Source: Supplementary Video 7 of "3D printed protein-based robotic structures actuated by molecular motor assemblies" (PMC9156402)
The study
The authors print microscopic objects from a soft protein hydrogel (bovine serum albumin with biotin, set by two-photon polymerization), coat them with a crosslinked meshwork of biotinylated actin filaments, and add filaments of rabbit skeletal muscle myosin II with ATP. There are no cells. They test what this coating does to objects of different shape and stiffness.

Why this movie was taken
It films one of the more complex designs, a miniature arm. It combines a hand (a palm panel with five fingers attached through soft joints) and a chain of V-shaped hinge units. The paper gives 0.5 mM ATP for starting the reaction; the label "4mM ATP" marks the later high-ATP condition. Red is fluorescence of the hydrogel; the actin and myosin do not appear to be shown. Single view, probably confocal (not stated for this movie). The printed clock runs from 0 to 21 min over 10 frames, some of them repeats. Scale bar 10 µm.

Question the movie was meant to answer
Do the shape and position of the arm and hand change over time, in which parts, and does anything differ once ATP is at 4 mM?

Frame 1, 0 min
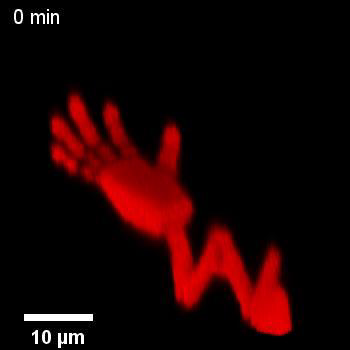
This is a cell-free contractile system: a soft albumin hydrogel skeleton wearing a thin actomyosin skin. Biotin in the gel lets the meshwork of biotinylated actin be anchored to its surface, probably through an avidin-type bridge. Bipolar myosin II filaments bind neighbouring actin filaments and, by hydrolysing ATP, slide them past one another. Because the actin is crosslinked and tethered, that sliding should become tension in the coat, much as in a cell cortex, and the gel should yield where it is thinnest or softest. ATP also releases myosin heads from actin, so its concentration affects both how fast the motors cycle and how long they hold on. The experiment asks whether this tension can fold a jointed object, and which joints give way.

At clock 0 the arm is open and extended. All five fingers are splayed, the thumb standing well away from the others, and faint, narrow joints link the four fingers to the palm, consistent with thin or sparsely crosslinked gel. The hinge chain runs as an open zigzag from the wrist to a bulky end block, possibly its anchor. Only the gel is labelled, so motor activity must be inferred from deformation, and a single frame cannot show whether tension is already present.

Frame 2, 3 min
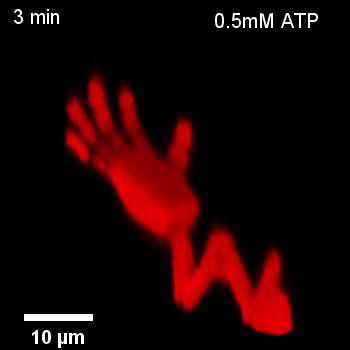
With 0.5 mM ATP now present, the arm has begun to move as a hinged lever. The V nearest the wrist narrows slightly as its wrist-side limb leans toward the next limb, carrying the hand thumbward by roughly 6–9°. The displacement grows along the arm, from about 1 µm at the heel of the palm to nearly 4 µm at the middle fingertip. The end block stays put and the rest of the chain barely shifts, which rules out drift of the whole field.

Myosin sliding in the actin coat probably builds tension that bends the gel at this compliant V, and the long hand amplifies a small angular change. Flow from adding ATP, or a tilt in depth, could also contribute.

The fingers remain splayed, with the thumb-to-index gap essentially unchanged, so the hand has turned nearly as a unit. Any tension at the finger joints has not yet folded them visibly.

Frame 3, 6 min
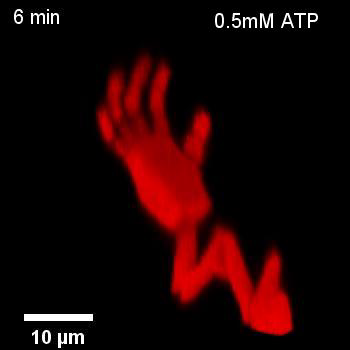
The coat's pull now seems to be bending the finger joints as well as the arm, so the hand no longer turns as one unit. The palm swings a further 8–10° or so toward the thumb side, but the index and middle fingers turn by 25–30°, the ring finger by about 20° and the little finger less. They therefore bend relative to the palm at their thin, soft bases, and the index and middle tips close from about 5 to 3 µm apart. The thumb mostly rides along, keeping nearly its orientation.

The wrist-side limb leans further over, and the tip of its V lifts by about 1 µm while the end block stays fixed. This continued, directional motion favours sustained myosin tension over a transient disturbance from ATP addition, though flow is not excluded. Unequal bending probably reflects differences in joint stiffness or coat tension. Dimmer ring and middle fingers suggest that they are also tilting out of focus, so these angles are projections.

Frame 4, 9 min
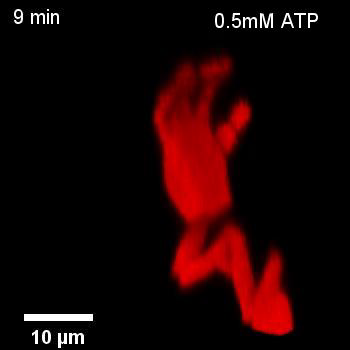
The coat's contraction is now spreading down the arm and out along the fingers, and it has sped up under unchanged 0.5 mM ATP. The palm swings about another 15° toward the thumb side. The V nearest the wrist keeps closing as its wrist-side limb leans over, and its tip lifts about 2 µm. For the first time the next bend shifts clearly, by 1–2 µm toward the fixed end block, so the hinge at that block narrows too. The small rotations add up along the chain.

The index finger now hooks toward the thumb: its outer part turns about 30° more than the palm, so it yields partway along its length, not only at its base. The thumb turns roughly with the palm, but a narrow dim gap exposes a joint within it. The little and ring fingers overlap and dim, probably because they are curling out of focus.

Progressive bending at several joints fits myosin tension accumulating throughout the coat better than ATP-addition flow, though without a no-myosin control this remains inference.

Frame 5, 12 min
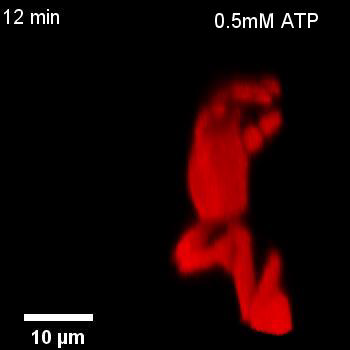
The coat keeps contracting under 0.5 mM ATP, and the hand is now closing into a grip. The palm turns another 10–13° thumbward, a little less than in the previous interval, so it now stands nearly upright. The outer part of the hooked finger beside the thumb, probably the index, turns by about 30° and lies roughly at right angles to its base; a second fingertip, probably the middle, curls alongside it. The thumb turns slightly more than the palm, by nearly 20°, but finger flexion does most of the closing: the index-to-thumb gap shrinks from about 5 to 2 µm or less.

In the arm, the wrist-side V is almost shut, its tip lifting another 2 µm, and the next bend moves about 1 µm toward the fixed end block. The heel of the palm now meets that bend, in projection at least, and real contact could limit further folding. Bending still follows the jointed, compliant sites, while the palm panel keeps its shape, probably because it resists the same myosin tension.

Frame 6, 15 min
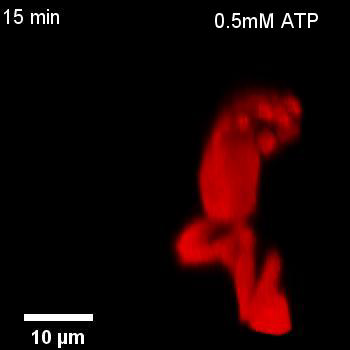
The actomyosin coat is still closing the grip under 0.5 mM ATP, but the large arm movements are slowing. The palm turns only about 5° further, less than half the previous step, and now leans past upright. The V tip nearest the wrist lifts about 1 µm, against 2 µm in the previous interval, and the next bend shifts only about 0.5 µm while the end block stays fixed. A narrow slit remains inside the V.

The fingers and thumb now meet in projection, so the last gap between their tips has closed. The thumb's outer segment turns roughly with the palm but dims strongly, suggesting that its joint is bending it out of focus. The fingers appear as separate bright spots joined by dimmer gel, probably because they too curl through the imaging plane. Real contact cannot be confirmed from one view.

Slowing is expected if bent gel and crowded parts increasingly oppose the tension, though ATP depletion or a compacted coat could also explain it. The heel still moves about 1 µm past the bend, so any contact there has not locked the arm.

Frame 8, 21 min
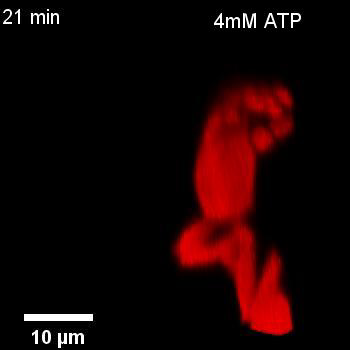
The coat keeps closing the hand slowly while ATP stays at 0.5 mM, then yields once ATP is raised to 4 mM. By 18 min the palm has turned about 3° further, the fingertips have moved another 2 µm over the thumb, and the pocket inside the grip is nearly shut, so contraction had slowed but not stopped. By 21 min, under 4 mM ATP, every part reverses: the palm turns back about 6°, the farthest fingertip retreats about 4 µm and the thumb about 2 µm, and the pocket reopens. The wrist-side V relaxes a little too, its tip dropping about 0.4 µm and its slit widening, while the end block stays fixed. The hand ends slightly more open than at 15 min, but still a grip.

High ATP speeds release of myosin heads from actin. With fewer heads bound at once, motor filaments may lose their grip, letting bent gel spring back; on membrane-bound actin, far fewer skeletal myosin filaments stay attached at 4 mM than at 1 µM ATP (PMC3545444). Recoil is partial, probably because residual myosin, a compacted actin coat or gel creep holds the rest; exchange may also be incomplete. The fixed block rules out field drift, though flow during ATP addition could still contribute. Depletion-induced rigor would hold shape, so it would not explain recoil by itself.

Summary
This cell-free system works like a simple muscle sheet wrapped around a jointed skeleton. Myosin II filaments slide actin in a crosslinked coat bound to the soft albumin gel, and the resulting tension probably bends the gel where it is most compliant. Only the gel is seen, so tension is inferred from shape.

At 0 min the arm is extended and the fingers splayed. With 0.5 mM ATP, the V nearest the wrist begins to close by 3 min, swinging the hand almost as a unit. By 6 min the fingers bend at their bases. By 9 min bending is fastest, the next bend shifts and the index finger hooks. By 12 min the wrist-side V is nearly shut and the fingers grip; by 15 min they meet the thumb in projection. Closing slows but continues to 18 min, when the palm has turned roughly 53° and the V tip has risen about 6 µm, while the end block stays fixed. At 21 min, under 4 mM ATP, the palm has turned back about 6° and the fingertips have retreated about 4 µm. The frames at 24 and 27 min show almost no further change in the hand.

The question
Yes, shape and position change over time. Between 0 and 18 min the wrist-side V folds most, the hinge nearer the end block narrows less, the fingers flex and the thumb bends late; the palm panel is carried without obvious folding. The 0, 6, 9 and 18 min frames show this clearly, although angles are projections.

ATP at 4 mM does make a difference. The arm was still closing in the last 0.5 mM frame and had reversed in the first 4 mM frame: hand, fingers and thumb all open, and the wrist-side V slightly. The recoil is partial, then the hand holds. The study's V-unit movie supports an effect of ATP: all 22 units that could be followed opened at 4 mM, and 15 partly closed again after washing back to 0.5 mM. This agrees with myosin letting go at high ATP. One arm, without a constant-ATP or no-myosin control and without a return to 0.5 mM, cannot prove it alone.

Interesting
1. Folding starts gently, peaks between 6 and 9 min (about 15° of palm rotation), then slows to about 3° between 15 and 18 min. Myosin loading or coat compaction may set the early pace, and gel resistance or crowding the later one. The timing is clear, the cause uncertain. Image labelled actin and myosin alongside the gel, and vary myosin dose and gel stiffness.

2. Bending is uneven: the wrist-side V outruns the hinge near the fixed block, and the fingers flex by different amounts. Local stiffness, coat thickness or attachment near the block could explain this; in the study's longer zigzag, too, the hinge beside the block lags at first. I am confident of the pattern, less so of finger angles. Three-dimensional imaging, stiffness mapping and printing the chain in reverse order would help.

3. Under 4 mM ATP the palm regains only about a ninth of its rotation, within the first 3 min, and then stays put to 27 min. A fast elastic step followed by a hold suggests that part of the fold is borne by releasable motors and the rest is locked by actin compaction, residual myosin binding or gel creep; contact between parts is another possibility. The pattern is clear, the explanation low to moderate in confidence. Try a wash back to 0.5 mM, then blebbistatin, then actin severing, to see which moves the fold.

